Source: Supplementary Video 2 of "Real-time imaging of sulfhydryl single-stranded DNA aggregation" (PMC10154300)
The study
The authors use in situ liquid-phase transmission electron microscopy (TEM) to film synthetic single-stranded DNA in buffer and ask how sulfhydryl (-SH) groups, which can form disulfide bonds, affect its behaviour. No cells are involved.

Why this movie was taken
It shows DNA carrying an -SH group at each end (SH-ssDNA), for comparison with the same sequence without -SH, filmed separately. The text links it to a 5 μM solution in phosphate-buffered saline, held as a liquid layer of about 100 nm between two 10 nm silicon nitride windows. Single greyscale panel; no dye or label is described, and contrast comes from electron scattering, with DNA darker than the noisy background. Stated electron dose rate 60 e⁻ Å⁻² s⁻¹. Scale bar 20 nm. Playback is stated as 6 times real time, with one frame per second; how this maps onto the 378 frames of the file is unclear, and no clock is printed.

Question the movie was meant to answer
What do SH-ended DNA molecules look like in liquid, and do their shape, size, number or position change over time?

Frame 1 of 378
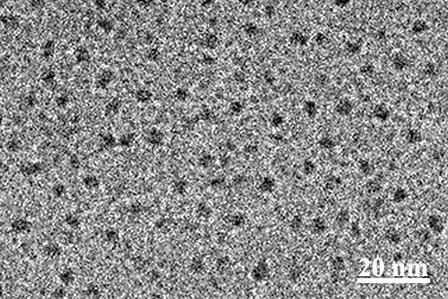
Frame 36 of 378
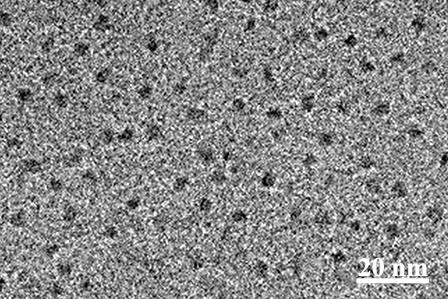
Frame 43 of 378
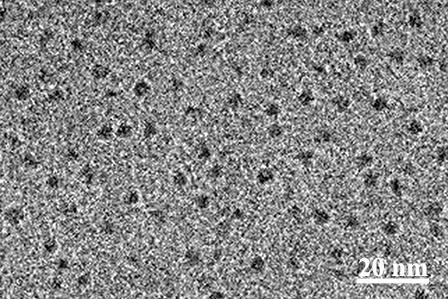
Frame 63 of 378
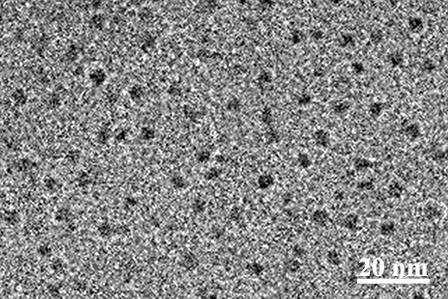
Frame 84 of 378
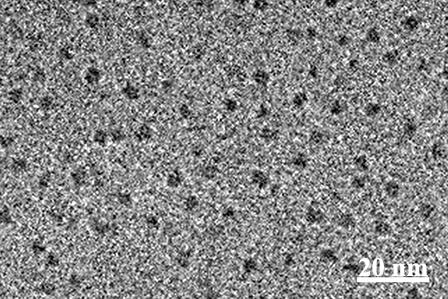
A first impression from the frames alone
About twenty times more particles than the stated concentration predicts, persisting only in the thiol-ended sample. Seen: about 60 compact, long-lived particles at the start. Calculation: 5 μM in about 125 × 83 × 100 nm gives about three molecules. According to the notes, the strand without -SH filmed separately shows fewer, smaller spots that do not persist. Inference: thiols may promote attachment to the silicon nitride, or assemble many strands into clusters dense enough to see. If particles are multi-strand clusters the true local excess is larger than twentyfold. Contamination or salt particles in this one cell are not excluded.

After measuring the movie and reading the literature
Far more particles than the DNA concentration predicts
The stated liquid film should hold about three DNA strands in view but 61 to 82 dark particles are counted, and because the films without thiols and with ten-fold less DNA also show an excess, it is not special to thiols and the particles may not all be dissolved DNA.

The decisive controls are missing: no buffer-only, blocked-thiol or replicate-cell movie is listed, and the liquid thickness was not measured. What follows is a count from four wide-field movies, probably three recordings, one per condition.

The paper films short single-stranded DNA with a thiol at each end and reads dark spots as DNA joined by disulfide bonds. The first reader saw too many spots for the stated concentration and thought this special to the thiol strand. The first part holds in 4 of 4 movies; the second does not.

In Video 2, 5 uM in the analysed area and 100 nm of liquid means about three strands. I count 82 spots falling to 61, against about one false detection in reversed contrast. The strand without thiols gives 31-39 where about three are expected. At 0.5 uM, 9-18 appear where 0.25 are expected, the largest relative excess. Ten times more DNA gives only two to four times more spots, and the published Fig. 3c starts at 61 against about 35. Number rises with DNA but far less than proportionally, close to the refuting result the reader named. Video 4, also 5 uM with thiols, has nearly the density of the film without thiols, 44 against 41, so a thiol effect on number is not reproduced.

Persistence differs. After 60 frames 73% of Video 2 spots are re-found and 18% without thiols, while planted permanent spots are re-found 95% of the time. Yet Video 4 gives 39%, although its drift matches Video 2's so closely that it is probably the same recording. Differences between movies unrelated to thiol are therefore large, and the cause is untested.

In Videos 2 and 3 almost 90% of spots keep their relative places while the image drifts; in Video 4 60% and in Video 1 38% do. Holding at a window is the best explanation, as for small gold particles (PMC3502471), but the plane was not seen. Liquid directly above cannot supply 75 objects from three strands, so loading, a thicker film or non-DNA material must contribute. Published mean diameters correspond to less volume than one dry strand, which keeps salt, beam products and contamination open; the bulk gel supports multimers but makes the shortfall larger.

Reviewer 1 already suggested that thiols may only increase adsorption, and the paper discusses the surface. What is left is the number mismatch, not found in the parts read: a caution of a known kind against treating these spots as a count of dissolved DNA.

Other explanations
1. Largely non-DNA particles (buffer salt, beam products, contamination, window texture): 0.35. For: excess without SH and largest at the lowest DNA concentration; no buffer-only movie; a dry 59-nt strand needs about 16.6 nm3 while spheres of the published mean diameters 2.4 and 1.4 nm hold 7.2 and 1.4 nm3 (sizes). Against: more and larger spots with more SH-DNA (Fig. 3); bulk gel shows SH-DNA multimers; low contrast can understate size, and my 3.5 nm blurred width corresponds to about one strand.
2. Wrong nominal numbers (thicker film, evaporation, concentration on filling): 0.4 as a contributor. A 1-um film would hold about 33 strands, near the Video 1 count; not testable here.
3. Multi-strand disulfide clusters alone (authors' reading): 0.05 as sole cause of the excess; supported as a process in bulk by the gel, but it enlarges the shortfall of strands and does not explain spots without SH.
4. Focus, contrast or processing differences explain the shorter persistence without SH: 0.4. For: Videos 2 and 4 differ by 0.34 although probably one recording; Video 1 contrast is lower (0.35 against 0.75) and its drift much larger, about 90 nm. Against: planted spots stay trackable. Adding noise to Video 2 left persistence unchanged, but that noise cost only 13 of 75 spots, a weak test.
5. Detection noise in Video 2: <0.02 (null 1.1 against 61-82).

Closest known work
PMC10154300 (opened): same data; reviewers raised, and authors discuss, surface adsorption; it plots counts but no comparison with expected strands was found. PMC3502471 (opened, passages): 5-nm gold in a silicon nitride cell stays visible because the window suppresses motion; same argument, but gold and no number budget. PMC13235647 (opened, passages): nanorod motion near silicon nitride depends on interaction sites and salt, with PBS increasing mobility, which if it carried over to DNA would count against strong sticking in PBS. PMC11962711 (not opened, search entry only): review of beam effects on quantification. What is left as new is the arithmetic mismatch of spot number with stated concentration, and its presence without thiols.

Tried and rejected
Fixed-threshold counts: thresholds were not comparable between movies and bright halos inflated the null; replaced by noise-scaled thresholds. Checks gave no output and are not used. Video 4 as a crop of Video 2: isotropic and stretched matches did not convincingly beat flipped nulls. Regular spacing as a sign of surface repulsion: clear in Video 2 (5th percentile 5.2 against 1.6 nm random) but not in Videos 3 (2.7 against 3.3) or 4 (2.4 against 2.1), so dropped. First planted-spot test mixed real and planted spots; redone on planted spots alone. Real time per frame left open.

